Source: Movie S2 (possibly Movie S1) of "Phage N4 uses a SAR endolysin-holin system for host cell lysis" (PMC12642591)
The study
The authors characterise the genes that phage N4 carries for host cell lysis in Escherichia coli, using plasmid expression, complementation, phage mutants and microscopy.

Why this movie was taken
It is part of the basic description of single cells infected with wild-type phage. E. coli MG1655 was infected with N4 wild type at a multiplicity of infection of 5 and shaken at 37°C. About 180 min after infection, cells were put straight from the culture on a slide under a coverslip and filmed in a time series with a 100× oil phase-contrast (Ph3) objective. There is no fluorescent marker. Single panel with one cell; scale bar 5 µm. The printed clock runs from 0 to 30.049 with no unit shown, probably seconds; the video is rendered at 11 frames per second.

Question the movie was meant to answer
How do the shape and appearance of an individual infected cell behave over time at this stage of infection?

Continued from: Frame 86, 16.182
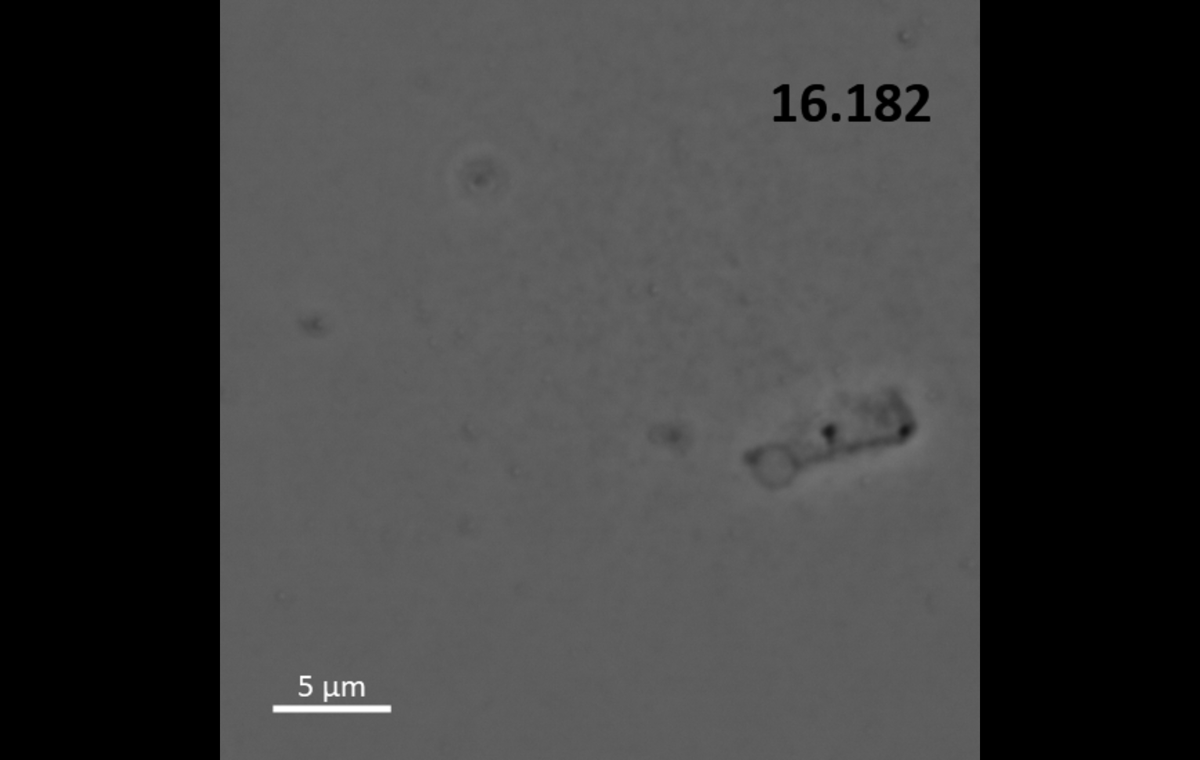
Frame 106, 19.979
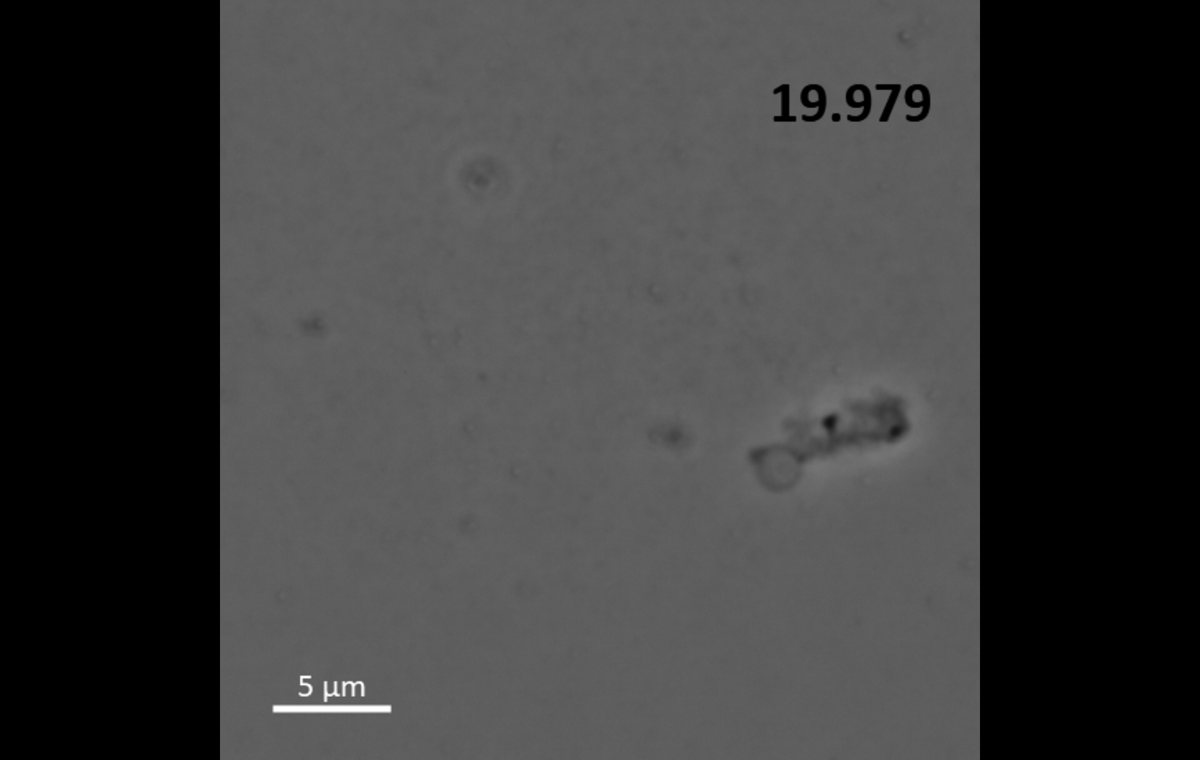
The lysed cell has nearly finished emptying, and its ghost is now slowly contracting. Over nearly 4 s, if the clock is in seconds, the remnant shortens from about 7.6 to 7.0 µm, and the thin line along the flank opposite the breach gradually becomes thicker and lumpier. The middle and far parts bow about 0.4 µm toward the breached side while the cap hardly moves, and the material between midcell and the far pole looks denser. With the envelope open it cannot have regained cytoplasm, so collapsed membrane and trapped debris are probably folding together. Nearby debris stays equally sharp, so a change of focus is unlikely, but the ghost rolling over could look similar.

If the folding is real, the wall sheet I inferred is only weakly stiff. Endolysin still bound to it may keep cutting, or the sheet may simply buckle as membrane tension relaxes.

The cap remains a closed sphere about 2 µm across, so its membrane has stayed sealed for several seconds beside an open breach. A faint ragged tuft now stands out on the breached side between the cap and the midcell knob, perhaps a torn flap of envelope. The knob moves with the bowing flank, which fits an attached aggregate or folded membrane better than soluble cytoplasm.

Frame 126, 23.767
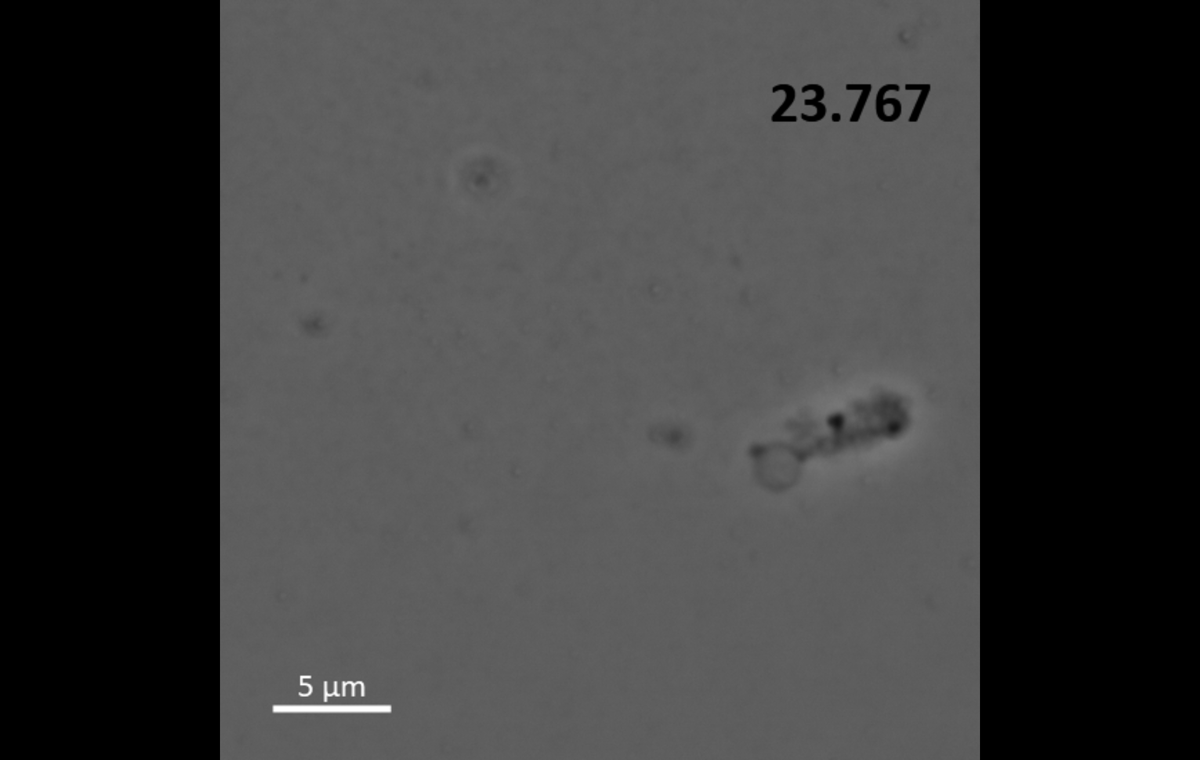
The lysed cell has become a nearly stable ghost. Over almost 4 s, if the clock is in seconds, it stays about 7.0 µm long, and the line along the unbroken flank keeps the thickness it had gained while looking straighter. The contraction seen before has therefore stopped without reversing, as expected if a slack sheet of wall and membrane has settled and what remains of the wall still holds the ghost extended.

The midcell knob drifts steadily toward the far pole by roughly 0.3 µm, mostly in the second half of the interval. A free particle of its size, about 0.5 µm, should wander a few micrometres in water in this time, so the knob is probably tethered to the envelope and carried by a slow local rearrangement.

The cap remains a closed sphere and may be swelling slightly, from about 2.05 to 2.15 µm across. The dark corner on its outer edge, present since just after the burst, draws in to a more compact spot, perhaps membrane folding where the sphere meets leftover wall. The ragged tuft beside the cap persists.

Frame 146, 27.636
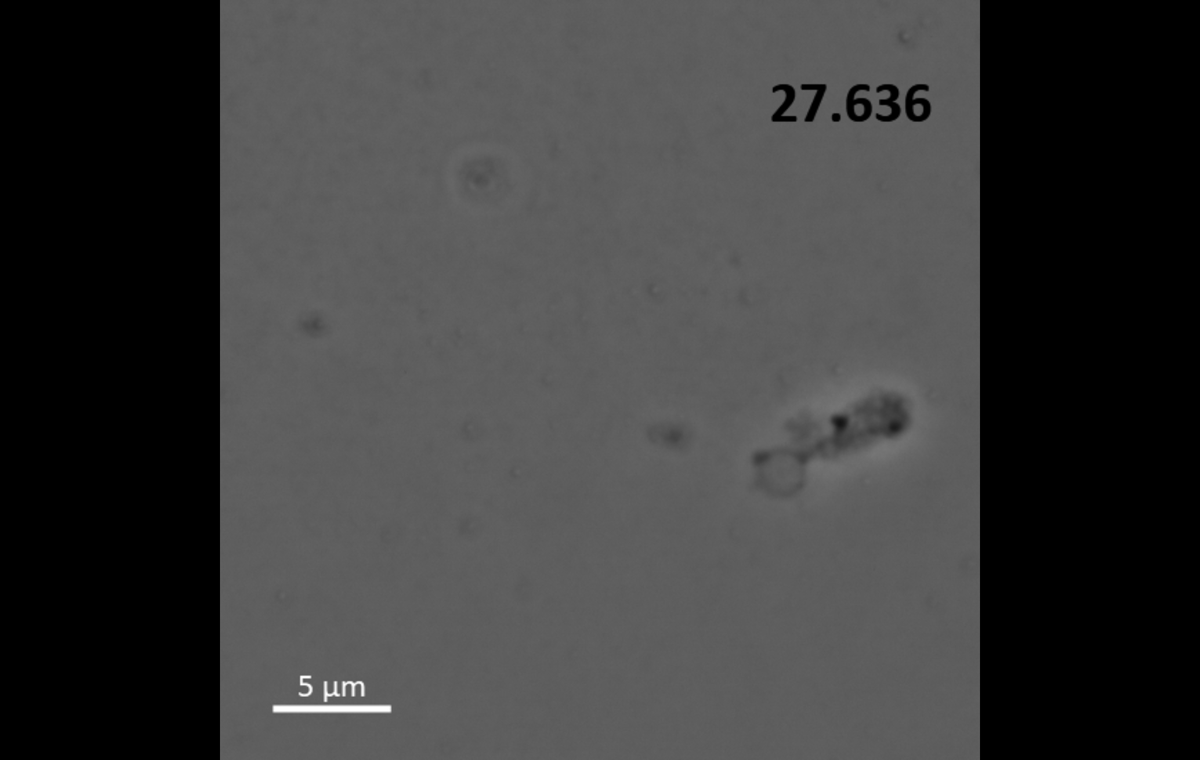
The lysed cell remains an open ghost of nearly constant length, about 7.0 µm, but its parts are still slowly settling. The midcell knob creeps another 0.15 µm or so toward the far pole. Motion in the same direction over two intervals fits a tethered body pulled by relaxing membrane or wall, although a slow roll of the ghost could add to it.

The sealed cap, about 2.15 µm across, shifts by nearly 0.3 µm, mainly sideways from the unbroken flank and mostly late in the interval, while staying joined to it. The dark spot at its outer edge stays attached and looks more like a short bar, probably membrane or wall lying along the sphere. A tiny projection on that edge appears and disappears.

The line along the unbroken flank keeps its thickness, about 0.7 µm, so nothing here shows further breakdown of the remaining wall. Most of the visible change is now at the cap, whose hinge to the ghost seems more flexible than the flank itself.

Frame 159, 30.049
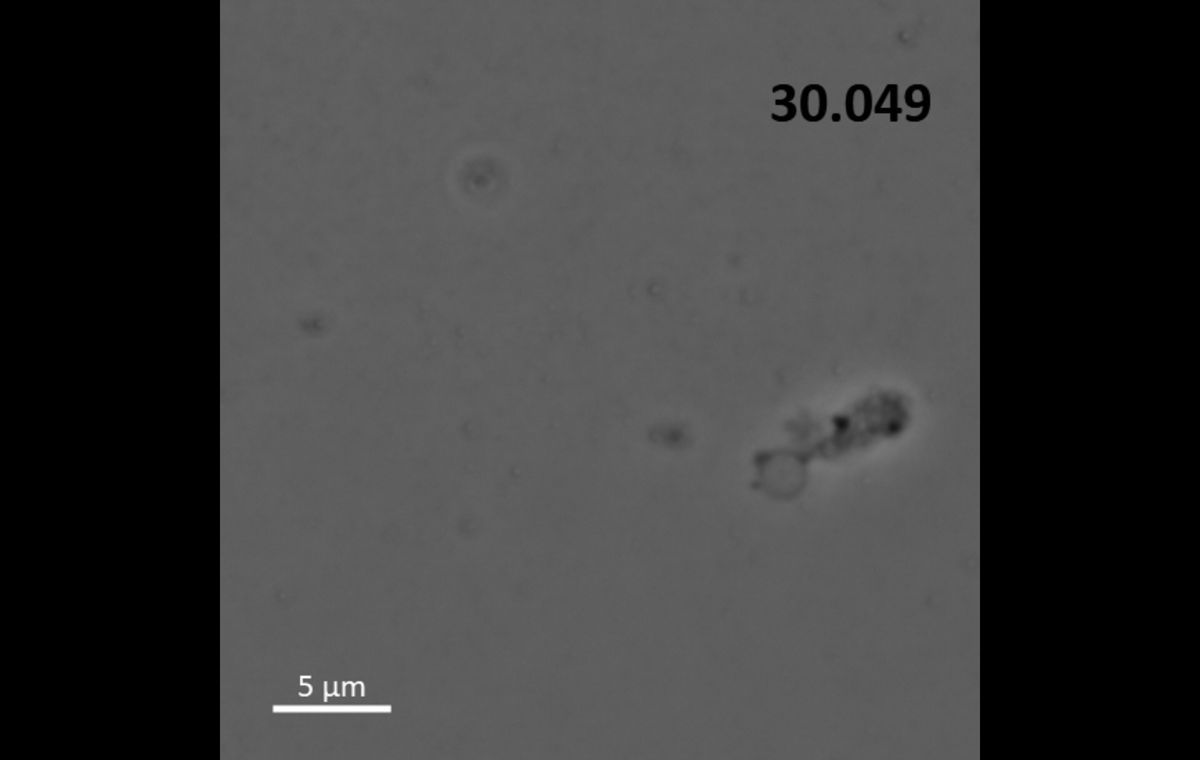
The lysed cell ends the movie as a nearly static ghost, about 7 µm long, with no visible sign of further collapse. Residual wall probably still holds its parts together. The sealed cap shifts only another 0.1 µm or so, and the midcell knob barely moves. The cap does still change: it reaches about 2.3 µm across, up from about 2.0 µm once it had rounded, roughly a 45% gain in volume if spherical. Slow water entry driven by trapped solutes, with membrane folds paying out area, would do this; it also supports the view that the cap is closed. A tiny spot on its outer edge comes and goes, as a tethered scrap of membrane might when it wobbles through focus.

Over the whole movie, the cell kept its shape for several seconds, shortened and widened as its body left one pole, then burst within a fraction of a second. This sequence fits wall failure followed by sudden outer-membrane rupture, but cannot assign steps to particular N4 proteins. The trigger is also uncertain: oxygen loss under the coverslip could have lowered membrane energization. Depolarization is known to trigger the lambda holin and the phage 21 pinholin early (PMC9239132), and pinholin depolarization is what releases SAR endolysins (PMC9025707).

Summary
Late in N4 infection, this *E. coli* cell is a virus factory held together by its envelope. Release generally requires inner-membrane damage, wall cutting by endolysin and outer-membrane disruption. At clock 0 (probably seconds) the cell is already abnormal: about 9 µm long, curved, swollen at midcell, yet still phase-dark. It holds this shape until about 7.7, when one pole begins to draw in. By 10.848 the dense body has shortened to about 7.5 µm and widened from 2.2 to 2.6 µm without losing volume, and by 11.187 an almost empty cap of envelope lies at the vacated pole. The likely cause is a failing wall that no longer enforces the rod. By 11.439 one flank of midcell has ruptured, and by 11.611 a broad cloud of contents has escaped, presumably including unresolved virions, and the far pole has collapsed inward. The far pole then springs back, and the open ghost re-extends to about 8 µm by about 13, probably on remaining elastic wall. The cloud is gone by about 16. The ghost settles to about 7 µm by about 20 and persists to 30.049 with a sealed, spherical cap that slowly swells.

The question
For this one cell the answer is clear. It keeps its swollen rod shape for several seconds, shortens and widens over about 3.5 s (7.663 to 11.187), then bursts explosively through its side within about 0.25 s (11.187 to 11.439). It empties (11.611 to 16.182) and leaves a nearly static ghost (to 30.049). The companion movie repeats the sequence in a second cell: one pole draws in, the cell shortens and thickens, the side ruptures near midcell at about 8.2 to 8.5 on its clock, and a round compartment remains at the vacated pole. A neighbour beside that cell stays phase-dark and unlysed to the end, so being mounted and imaged for 30 s does not by itself burst every cell. For infected cells in general the answer is still only partial: two cells show neither how common this sequence is nor when the initial swelling arose. The movie cannot assign steps to N4 proteins, and without an uninfected control on the slide, an effect of mounting on timing remains possible.

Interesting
1. The pale band and patch persist for about 11 s and move with the cytoplasm. They could be compact DNA, virion assembly zones or membrane-bound fluid spaces. I am confident they persist, but not what they are. DNA and inner-membrane dyes, or electron tomography of cells at this stage, would distinguish these.

2. The empty polar cap survives the burst, becomes a sealed sphere and swells from about 2.0 to 2.3 µm across. Outer membrane could therefore reseal locally, even where disruption is expected, and take in water. I am fairly sure it is closed and moderately sure it is outer membrane. Outer-membrane, inner-membrane and periplasmic fluorescent markers would test this; comparing spanin mutents would show whether spanin action limits such caps.

3. The main rupture is through one side of midcell, with at most a faint leak on the other flank, and that flank recoils and stays extended for almost 20 s. Lambda-infected cells, by contrast, mostly rupture at a pole, where the holin gathers (PMC10865782). In N4 infection wall cutting may be spread along the cell, with failure at the weakest or widest site. This is tentative, because two cells are few and rolling could mimic some ghost changes. Labelling peptidoglycan with fluorescent D-amino acids before lysis, across many cells and an endolysin mutant, would test it.

